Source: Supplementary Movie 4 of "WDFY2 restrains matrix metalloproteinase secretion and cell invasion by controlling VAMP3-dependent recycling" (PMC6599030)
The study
The authors examine WDFY2, a protein found on endosomes that has a lipid-binding FYVE domain, in cultured human cells. They ask where it sits in the endocytic pathway and what it does in the sorting and recycling of cargo.

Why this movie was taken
It is part of the tests of the role of actin at WDFY2-labelled endosomes. Living hTERT-RPE1 cells (a human cell line) stably expressing GFP-WDFY2 are filmed before and after adding Latrunculin B (10 µM), a drug that depolymerises actin. Green is GFP-WDFY2, which marks endosomes and endosomal tubules; actin itself is not labelled. There is a single panel, of deconvolved widefield images taken every 3 s. The printed clock runs from 0 to 357 s. The time of drug addition is not given in the text supplied here and is not shown in the first or last frame. The description gives the scale bar as 10 µm.

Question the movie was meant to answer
Does depolymerising actin affect the endosomes and tubules labelled by GFP-WDFY2 and, if so, how and how soon?

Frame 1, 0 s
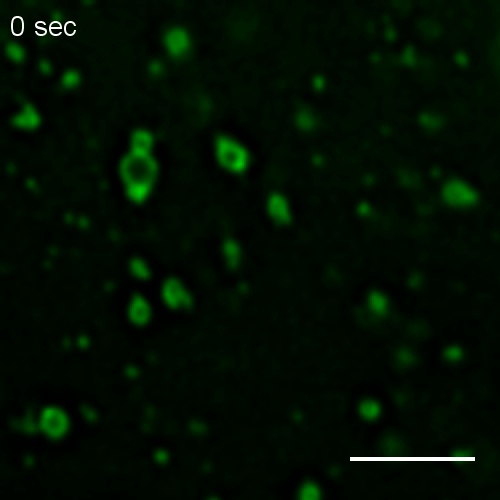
GFP-WDFY2 marks the endosomes of a living RPE1 cell, the compartments where internalised cargo is either kept for degradation or sent back to the surface. From other work, FYVE domains bind PI3P, a lipid on the cytosolic face of early endosomes, so WDFY2 should coat the limiting membrane and leave the lumen dark. The larger vesicles fit this, appearing as rings around unlabelled lumens, and the biggest is about 3 µm across, large for an early endosome. The many small puncta are probably smaller endosomes or tubule fragments, too small to resolve a lumen.

Recycling cargo typically leaves through tubules drawn from the vacuole. In other systems, branched actin made by WASH and Arp2/3 organises these sites, and actin forces are thought to help tubules detach. Latrunculin B sequesters actin monomers, so filaments that turn over are lost, which tests whether tubules need actin to form, stay short or be cut.

At this moment WDFY2 is firmly on membranes, with little cytosolic haze. Several endosomes are drawn out or pointed, and the largest has a smaller ring against one end and a bright cap at the other, which could be a tubule base, a neighbouring vesicle or a WDFY2-rich domain. A lower ringed endosome, nearly 2.5 µm across, already trails a faint, forked tail whose tip lies about 2.8 µm from its centre, probably one or more thin tubules. I take this as the probable pre-drug state, though the frame does not show it.

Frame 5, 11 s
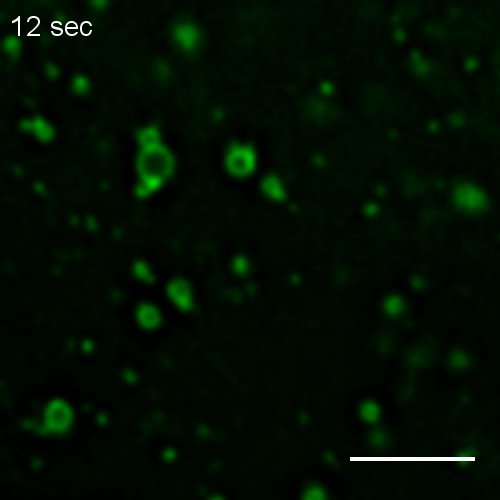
The endosomes are remodelling their membranes within seconds, pushing out and withdrawing short WDFY2-coated protrusions. On the largest, the bright cap narrows and bends into a stubby process with a small knob at its tip, which favours a tubule base or bud over an evenly coated patch, though a tethered vesicle would look similar. The ringed endosome beside it trades its single point for two short horns, while a smaller elongated one below rounds up.

The tapered endosome may be shedding carriers. By 3 s a dim punctum lies beyond its tip and moves away at roughly 0.7 µm/s before pausing, a speed compatible with microtubule motors. The tail then stretches, and by 12 s a second faint punctum sits just off it. Fission is likely, but a vesicle entering focus or an unresolved thin neck remains possible.

Vacuoles keep their size and WDFY2 stays on membranes, so there is no clear drug response; this is probably baseline tubule turnover.

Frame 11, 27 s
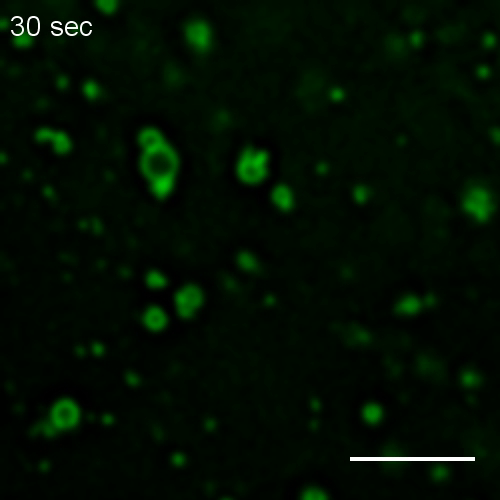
The endosomes keep reshaping their protrusions without clearly releasing them, so tubule formation here looks reversible rather than always ending in fission. On the largest endosome the knobbed process loses its separate tip by 21 s, then becomes a compact, bright cone and swings around the vacuole's lower end. A continuous bud fits this better than a tethered vesicle, though a vesicle pulled in close remains possible. The small ring at the opposite pole opens a clear lumen but stays apposed, with no visible fusion.

The neighbouring endosome keeps two horns that change length and thickness, perhaps as motor pull and membrane tension compete. The tapered endosome shortens to a rounder form with no tail by 30 s. Farther off, a rounded endosome stretches toward a nearby punctum, which may be a new tubule or a close neighbour.

Vacuole size and membrane-bound WDFY2 hold steady, so an actin-loss response is still not evident.

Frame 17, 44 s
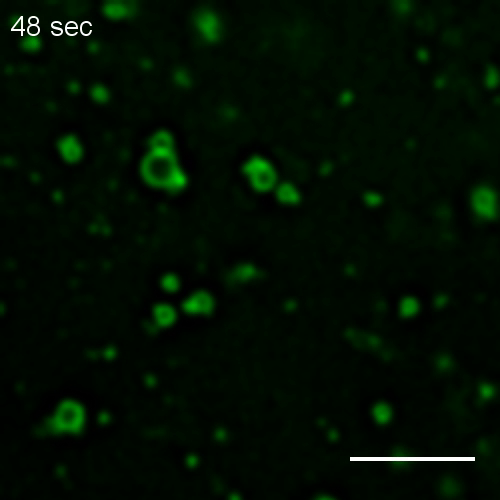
The endosomes are still drawing out and taking back WDFY2-coated membrane, and the bright domains now also seem to move along the vacuole surface. On the largest endosome the cone continues around to the side by 48 s without detaching. This fits a continuous bud or tubule base, possibly steered by a motor, although rotation of the whole endosome is possible. The small ring stays apposed at the other pole, its lumen still separated by a bright boundary.

The neighbouring endosome's two horns thicken and merge into one broad cap by 45 s, so they were probably mobile domains of one membrane. Farther off, a two-lobed endosome becomes one compact body by about 39 s, through either tubule retraction or fusion of two vesicles. Meanwhile, an endosome in the cluster below extends a tapered process toward its neighbour, and a dimmer one gains faint tails.

Protrusions still form and collapse and vacuole size holds, so loss of actin function is not yet evident.

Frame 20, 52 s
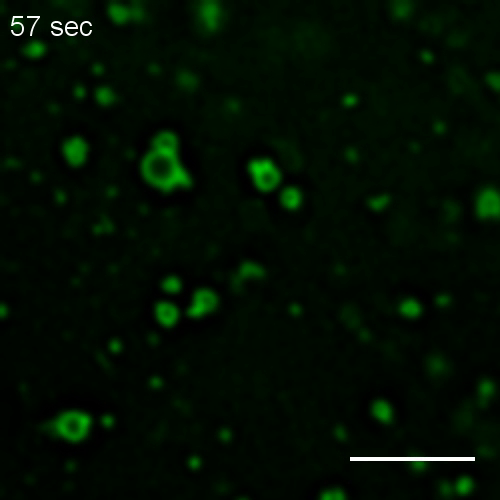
The endosomes are still extending and reshaping tubule bases, and one may have released a carrier. In the central cluster, a faint appendage on the lower endosome becomes a separate punctum by 51 s and lies about 2 µm from the endosome's centre by 57 s. This fits fission, though the punctum is dim enough for a passing vesicle to look similar. The adjacent endosome swings its process around and draws it out as its lumen clears.

On the largest endosome, the compact cone tapers into a pointed process with a dimmer tip, as expected if WDFY2-coated membrane is being pulled thinner. Its neighbour's broad cap splits into two lobes again, supporting mobile domains on one membrane. The lower ringed endosome still carries the faint tail it has had since the start, so a tubule-like process can persist for nearly a minute in an untreated cell.

Away from these vacuoles, a faint body that was drawn out at 24–36 s and compact at 39–45 s stretches again into a streak about 4–5 µm long at 48–54 s, then looks broken by 57 s. It may be an out-of-focus endosome extending and retracting a tubule, or a free tubule. Long, changeable processes may therefore exist without the drug, though this example is too dim to show a parent.

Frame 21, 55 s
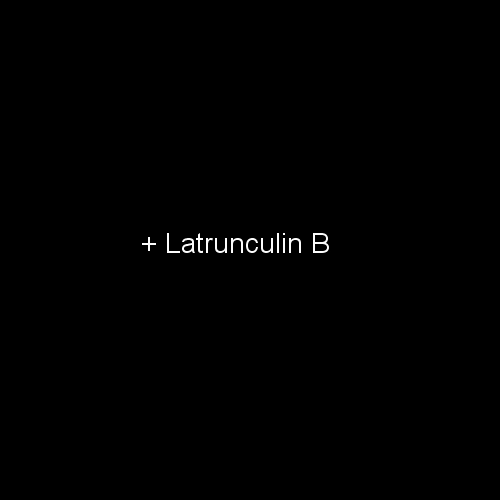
The cell now receives Latrunculin B: a title card announcing the drug follows the 57 s image, so everything described so far is the untreated baseline. This confirms the pre-drug reading and means that the faint 4–5 µm streak at 48–54 s, whatever it was, cannot be a drug response. With actin intact, WDFY2-coated endosomes were already extending and retracting short processes, shifting bright domains around their vacuoles and occasionally perhaps releasing a carrier. One of them also held a tail, with its tip 2.4–3 µm from the body's centre, for the whole 57 s, so persistence alone will not mark a drug effect.

The card shows no endosomes, so it says nothing about their response or about the time lost around the addition. From other work, latrunculin enters cells readily and binds actin monomers, so fast-turnover filaments, such as the branched networks on endosomes, should go early. If these limit tubule length or aid fission, tubules should become longer and more persistent; if they drive extension, protrusions should become fewer.

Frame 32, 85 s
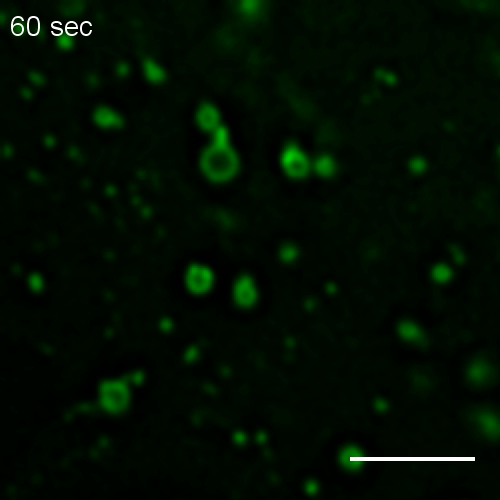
The endosomes come back into view after the latrunculin card still coated with WDFY2 and with open lumens, so there is no collapse or clear tubule response at first sight. The clock reads 60 s, but the endosomes have rearranged more than they did over the entire 57 s baseline, so filming was evidently paused while the drug went in, probably for a minute or more. The cell's exposure to latrunculin is therefore longer than the clock implies, by an unknown amount. The rims of the two main ringed endosomes are also about 20% dimmer than before, through focus, bleaching or some loss of WDFY2, which cannot be told apart.

The largest vacuole is still about 3 µm across and carries a bright, stubby process roughly 1 µm long, with a smaller ring touching its tip. This may be the earlier mobile bud, now between the two compartments, or a new process; contact does not prove that their lumens connect. Its neighbour keeps a WDFY2-rich cap on one side. The lower ringed endosome has a punctum at one corner and a faint, broken tail at the other, very like the tail it carried before the drug.

Such protrusions also formed before the drug, so only longer or more persistent tubules would indicate an effect.

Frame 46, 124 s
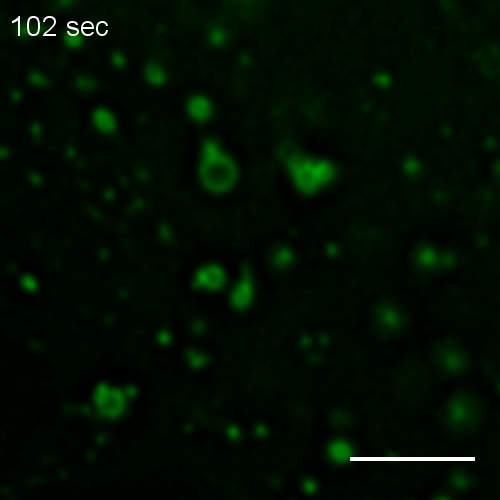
The endosomes are holding on to some WDFY2-coated processes while others let go, which is not yet different from the untreated state. The largest vacuole keeps one stub at the same pole from 60 to 102 s, whereas its presumed counterpart moved around the vacuole before the drug. The stub lengthens from about 1 to nearly 2 µm on a broad base, as if membrane is still being pulled out without being cut. The small ring at its tip comes away by 96–102 s, through loss of a tether or fission of an unresolved neck, so not all separation has stopped. The lower ringed endosome keeps its faint tail too, but it already did so before latrunculin, so a long-lived process is not in itself a drug effect.

In the central cluster, a pointed endosome keeps its process from 66 s and draws it into a tail about 2 µm long. The largest vacuole's ringed neighbour and an adjacent vesicle become one lobed body by 96 s, through either close docking or fusion, and a faint tail appears by 102 s.

Vacuole size is steady, and these lengths overlap with baseline, so no drug response is established.

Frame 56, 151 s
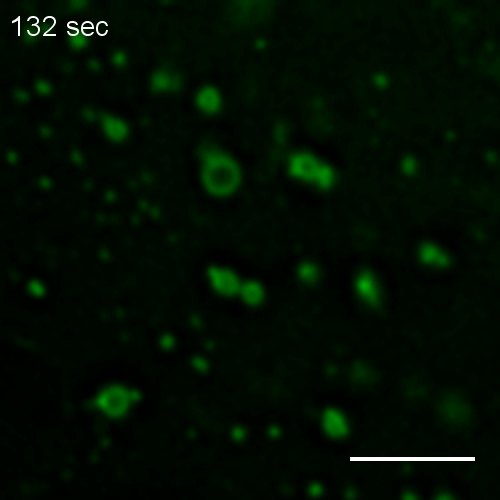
The endosomes are still losing their WDFY2-coated processes, at least 70 s into latrunculin. In the central cluster, the tailed endosome keeps its process until 108 s. By 111 s the tail is gone and a faint punctum lies beyond the former tip, as expected if the tubule broke, although retraction beside a passing vesicle is possible. The endosome then rounds up against its neighbour, which points a process the other way; they touch, but their boundaries remain distinct.

The largest vacuole gives up its bright WDFY2 domain. Its stub narrows toward the endosome above it by about 108–117 s, then becomes a dim, broad bulge, and the brightest part of the rim falls from about twice the typical rim level near 100 s to about 1.3 times by 129–132 s, while the rest of the rim holds steady. Retraction with spreading of the coat would do this, as would partial release or a tilt out of focus. In an untreated cell of this study, coronin, a marker of branched actin, sits on such bright buds (Supplementary Movie 3), so actin loss is a possible cause, though one vacuole cannot show it. Its neighbour resolves into a ringed body with a second lobe, while a faint streak about 2 µm long nearby may be a detached tubule.

Membrane pulling and tail loss continue, perhaps driven by microtubule motors or by remaining actin, and vacuole size is steady.

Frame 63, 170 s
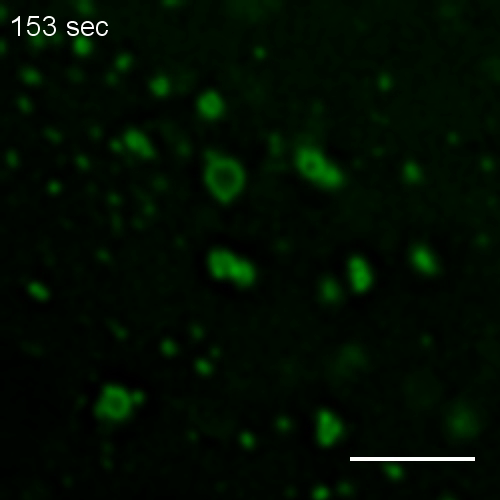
The endosomes are still starting new protrusions at least 90 s into latrunculin, so depolymerisation, if already effective, has not abolished membrane pulling. The largest vacuole, its rim now nearly even apart from a dim bulge at the old stub site, draws out a short point at the opposite pole by 147 s and sharpens it by 153 s. A small horn remains at the old site, which suggests two pulling sites on one membrane, perhaps through microtubule motors. Neither site regains the bright WDFY2 domain that the vacuole carried earlier.

In the central cluster, the touching pair parts slightly at 138–141 s, with a lumen visible in the larger one, then presses together again by 147 s and looks like one lobed body. That reversal favours docking, or a tether, over completed fusion, and makes the similar merger I noted at 96 s less convincing.

A nearby endosome loses its faint tail within about 6 s and becomes two-lobed, while the ringed neighbour keeps its lobe attached and elongates. No long tubules have accumulated, so no effect on tubule length is established.

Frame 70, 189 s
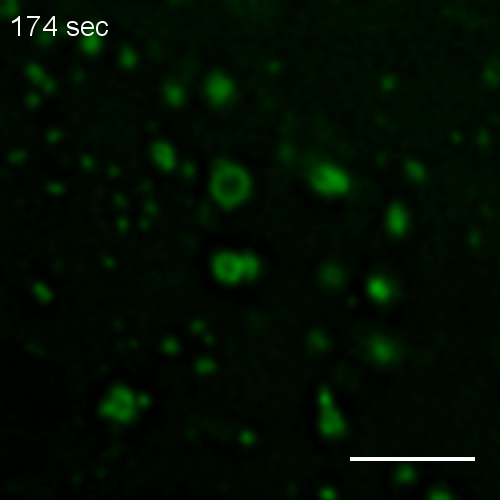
The endosomes can still pull out and take back WDFY2-coated tubules at least 100–115 s into latrunculin. An endosome well below the central pair, round until recently, is angular by 156–159 s, extends a thin process about 2 µm long by 165 s, recoils by 171 s and extends again with a knobbed tip at 174 s. This repeated cycle fits intermittent motor pulling against membrane tension. Near the largest vacuole, another endosome carries a tail of similar length from 156 to 168 s and loses it by 171 s. No released carrier is clear, so retraction is as likely as fission. The vacuole's own point also flattens by 174 s.

A peripheral endosome travels roughly 4 µm, stretching as it moves and trailing a tail at 168 s, probably under microtubule motor force against drag or a tether. The touching pair again shows a ringed body beside a distinct lobe, favouring docking over completed fusion.

Tubules remain short-lived, with no clear lasting drug effect.

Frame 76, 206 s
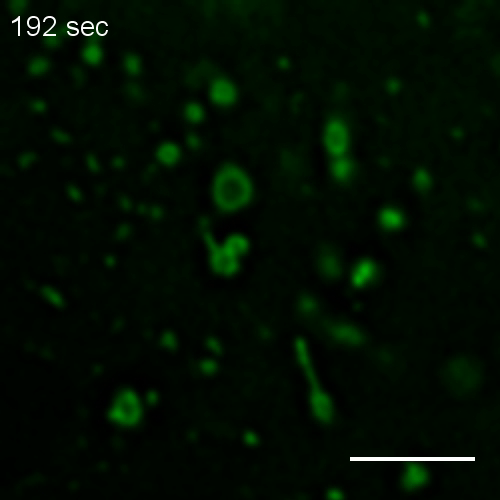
The endosomes are now growing longer WDFY2-coated tubules that stay attached, at least two minutes into latrunculin. The endosome whose knobbed tip had just re-emerged draws it into a continuous tubule. Its tip lies about 2.5 µm from the body's centre at 174 s and 5.5 µm by 192 s, with the fastest advance, roughly 0.5 µm/s, at 180–183 s. The body follows slowly and tapers toward the neck, so the membrane is under tension, probably from a microtubule motor at the tip.

In the central pair, one endosome points out by 177 s and extends a thin process of 2–3 µm. It dims or shortens at 189 s and is distinct again at 192 s, through retraction and regrowth or a brief tilt out of focus. Its partner keeps a separate ring.

This is the clearest long, attached tubule so far; the attached tail in the untreated cell reached only about 3 µm from its body's centre. That is as expected if actin loss weakens fission or restraint of the tubule, but one or two examples do not settle it. The largest vacuole stays smooth, so the change is not uniform.

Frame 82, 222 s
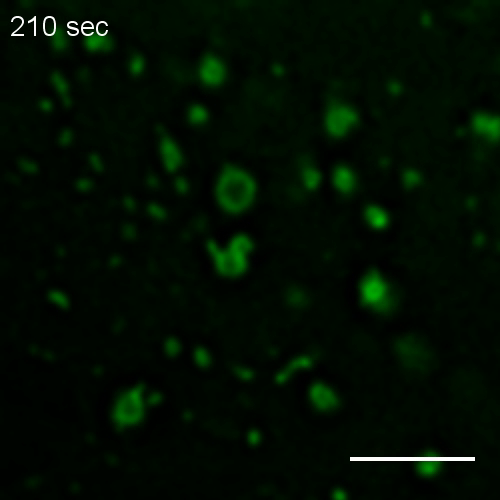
The endosomes can still cut a long tubule free at least 145 s into latrunculin. The long tubule stays attached through 201 s as its neck thins and its tip brightens, having shortened slightly since 195 s. It bends by 204 s, with only a faint neck left, then lies as a curved, separate piece by 207 s. At 210 s it is about 3 µm long with a clear gap from its parent, which has rounded up as if tension were released. This is the most convincing fission so far, so the tubule was not failing to sever. Cutting may be delayed, or may rely on motor tension, other fission machinery or remaining actin.

In the central pair, the thin process shortens to a stouter arm without a clear released fragment, so retraction is likely. The ringed endosome near the cell's lower cluster draws out a new point by 204–210 s, while a two-lobed endosome separates into two bodies. Tubules are still turning over.

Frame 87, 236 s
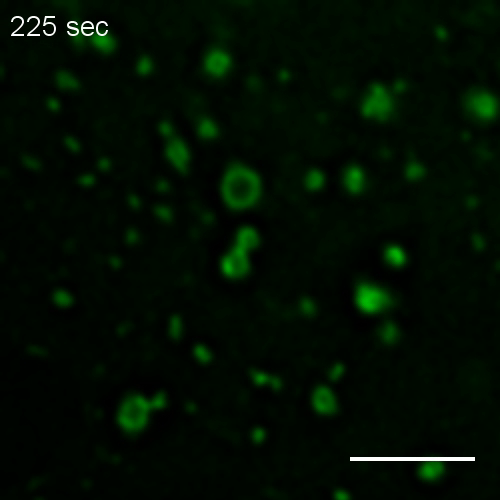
The freed tubule is still being pulled after leaving its parent, and it appears to divide again at least 160 s into latrunculin. It bends into a hook by 216 s, its end meeting a small punctum, then straightens to 4–5 µm by 219 s; contact or fusion with that punctum may account for the added length. By 222 s two pieces lie about 3 µm apart, the smaller having moved roughly 2 µm in one step back toward the endosome that shed it. Opposing motors could stretch and snap it, though a thin connection may be unresolved.

A bright endosome moves up to 0.9 µm/s, then reverses by 225 s, as expected for microtubule transport, which therefore remains active.

In the central pair, the arm is withdrawn by about 219 s, and a neck-like bridge joins the two bodies. The lower ringed endosome loses its point while gaining a knobbed connection to the adjacent punctum, a tether or a new tubule. Scission-like events continue, so actin loss has not evidently blocked them, and the largest vacuole stays round.

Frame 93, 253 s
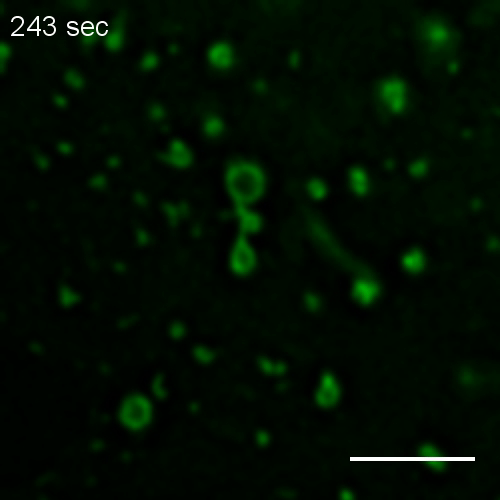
The endosomes are now drawing out their longest WDFY2-coated tubule so far, at least 170–185 s into latrunculin, while a severed piece of tubule goes back to its parent. A bright endosome shows a dim extension at 231 s that is bent and short at 234 s, and by 243 s it stretches about 8 µm from the body's centre, advancing at roughly 0.4–0.5 µm/s. The body stays nearly in place, so a microtubule motor is probably pulling the tip. The tubule is dim and slightly blurred, so its first appearance may partly be a tilt into focus.

The smaller piece of the earlier tubule approaches the endosome that shed it, touches it at 231 s, joins it by a neck at 234–237 s and is taken up as a bright pole by 243 s. Fusion is likely, since the piece does not part again here, though tight docking is possible. Cutting therefore need not commit membrane to leaving.

The largest vacuole, round until 225 s, sends a point toward the central pair from 228 s. By 243 s thin bridges link all three bodies and the lowest is drawn into a teardrop, which suggests mechanical attachment rather than proven fusion. The lower ringed endosome, by contrast, parts from its knobbed process by about 240 s.

A second very long tubule strengthens the case that actin loss lets tubules overextend before cutting, though one brief movie cannot prove it.

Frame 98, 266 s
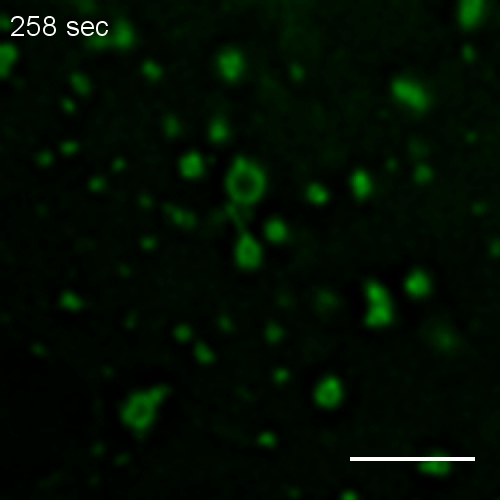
The endosomes can still cut their longest tubules, at least 185–200 s into latrunculin. The 8 µm tubule breaks between 243 and 246 s: a stump of about 3 µm stays on the parent while a separate faint streak lies farther along its former path. The distal piece seems to move on another 4–5 µm by 249 s, then fades, probably leaving focus under motor transport. The stump shortens over several seconds into a two-lobed body, as expected for retraction after tension is released. Overextension may therefore delay cutting, but does not prevent it.

In the central trio, the middle body comes off the vacuole by 252 s and moves aside as a round endosome by 255 s, so its links were attachments, not fusion. The lowest endosome keeps a thin process reaching past it toward the vacuole, which suggests the teardrop was drawn out by its own tubule. The lower ringed endosome regains a 2 µm process at 255 s where a crescent had lain beside it, by re-docking or fusion, or because an unresolved neck persisted; its earlier parting is less certain.

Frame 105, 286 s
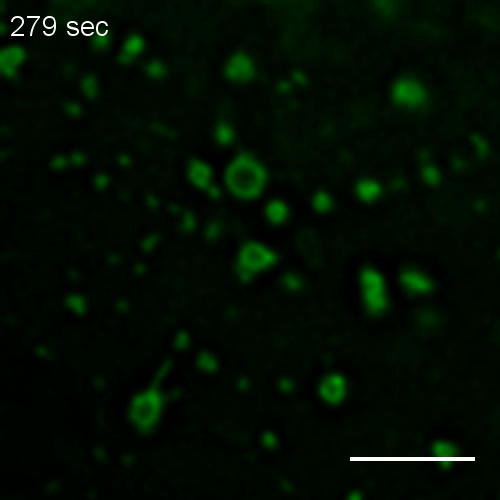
The endosomes are still alternating between tubule growth and retraction at least 200–220 s into latrunculin. The lowest member of the central trio keeps a thin process toward the vacuole through 264 s and shows it again by 270–273 s. By 276 s only a blunt point remains, and by 279 s a point faces sideways while a small knob, present from 270 s, persists at the opposite end. Retraction is likelier than fission, since no clear fragment leaves, and pulling sites seem to shift around the membrane. The round endosome presses against it at 267–273 s, then leaves intact, so this was docking rather than fusion.

The lower ringed endosome loses its broad point, then shows a straight, thin tubule about 2.5 µm long at 279 s, absent 3 s earlier. Rapid motor pulling could do this, as could a tilt into focus.

Beside the trio, a faint 4–5 µm beaded streak at 261–267 s gives way to separate puncta, possibly a fragmenting tubule. Tubules are neither abolished nor steadily lengthening.

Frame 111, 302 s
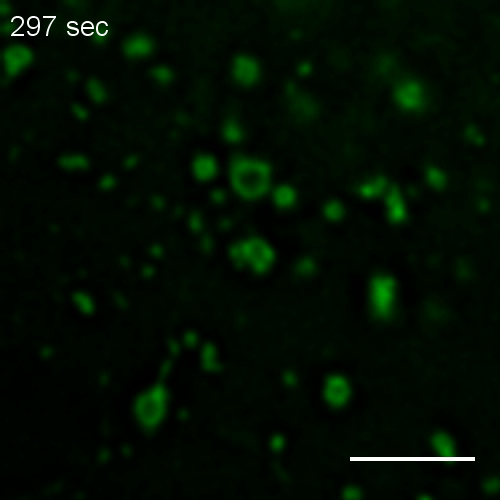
The endosomes can keep a long tubule attached for many seconds, at least 220–240 s into latrunculin. The lower ringed endosome holds its thin tubule from 279 to 294 s and extends it until the tip lies nearly 6 µm from the body's centre, about twice the reach of the tail it carried before the drug. Such persistence makes a brief tilt into focus less likely. At 297 s the tubule looks beaded or broken while a tapered base remains on the parent. Fission is probable, but thin connections between beads may be unresolved. The tubule outgrows the old tail but does not outlast it, since that tail was held for at least 57 s.

The lowest member of the central trio switches its pulling site again, sending out a faint tail by 285–288 s, stretching along it at 294 s, then recoiling into a lobed body. The largest vacuole's single point becomes two corners by 297 s.

An elongated endosome travels about 5 µm in the last 9 s, reaching 0.9 µm/s, and comes up against another. Microtubule transport is therefore probably intact, and could supply the pulling force. Longer reach or delayed cutting remains plausible, but turnover is not blocked.

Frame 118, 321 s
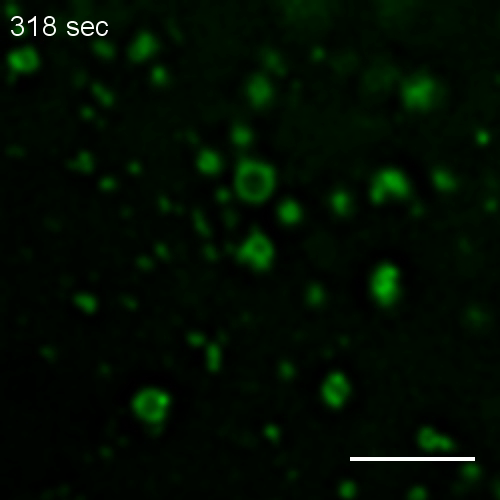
The endosomes are taking back or shedding their tubules, at least 240–260 s into latrunculin, and no very long one is attached now. The lower ringed endosome has no tubule by 300 s, while a short piece remains at its former tip. By 303 s a streak of similar size lies about 3 µm farther away, so the cut piece probably left as a carrier, supporting the fission I inferred at 297 s. The tapered base then collapses into a compact bright patch on the rounded vacuole, about twice as bright as the rest of the rim, as expected when a stump recoils once tension is lost. WDFY2-rich domains can therefore still form late in the treatment.

The endosome that arrived by fast transport joins its neighbour into one bent body by 300 s. They stay together and shorten into an arch by 318 s, so fusion is more plausible than in the earlier mergers that came apart, although tight docking would look similar. The arch points a faint tail outward at 303–309 s, and a dim punctum lies beyond that arm at 318 s, a possible carrier.

The lowest trio member gathers its lobes into an angular body. Long tubules therefore remain episodic, even late in the treatment.

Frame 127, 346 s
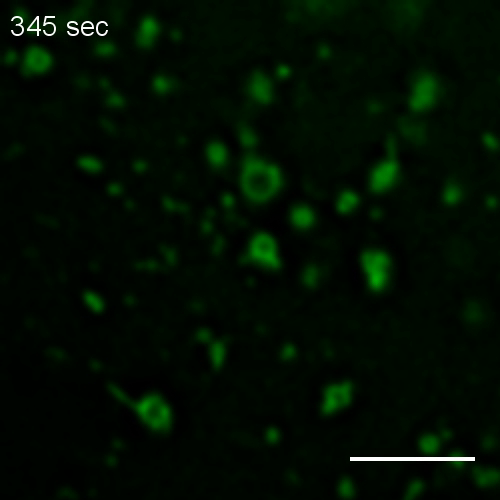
The endosomes are still starting new WDFY2-coated tubules at least 260–285 s into latrunculin, so late treatment has not exhausted the pulling machinery. The lower ringed endosome rounds up, then sends out a short point by 333 s from a side away from its earlier bright patch. This becomes a thin, straight tubule about 3 µm long by 345 s, growing at roughly 0.2 µm/s. Repeated tubulation from one vacuole at different sites fits motors attaching wherever they can.

The arched endosome straightens by 321 s, and its two arms become one compact body with a single thin tubule of about 2 µm by 333 s. It keeps the tubule through 345 s as it dims. The loss of separate lobes strengthens the case for fusion, though content mixing is not shown.

The lowest trio member opens a clear lumen but keeps a drawn-out corner, and the largest vacuole's side point appears only briefly. Tubule formation clearly persists; no fission is evident here.

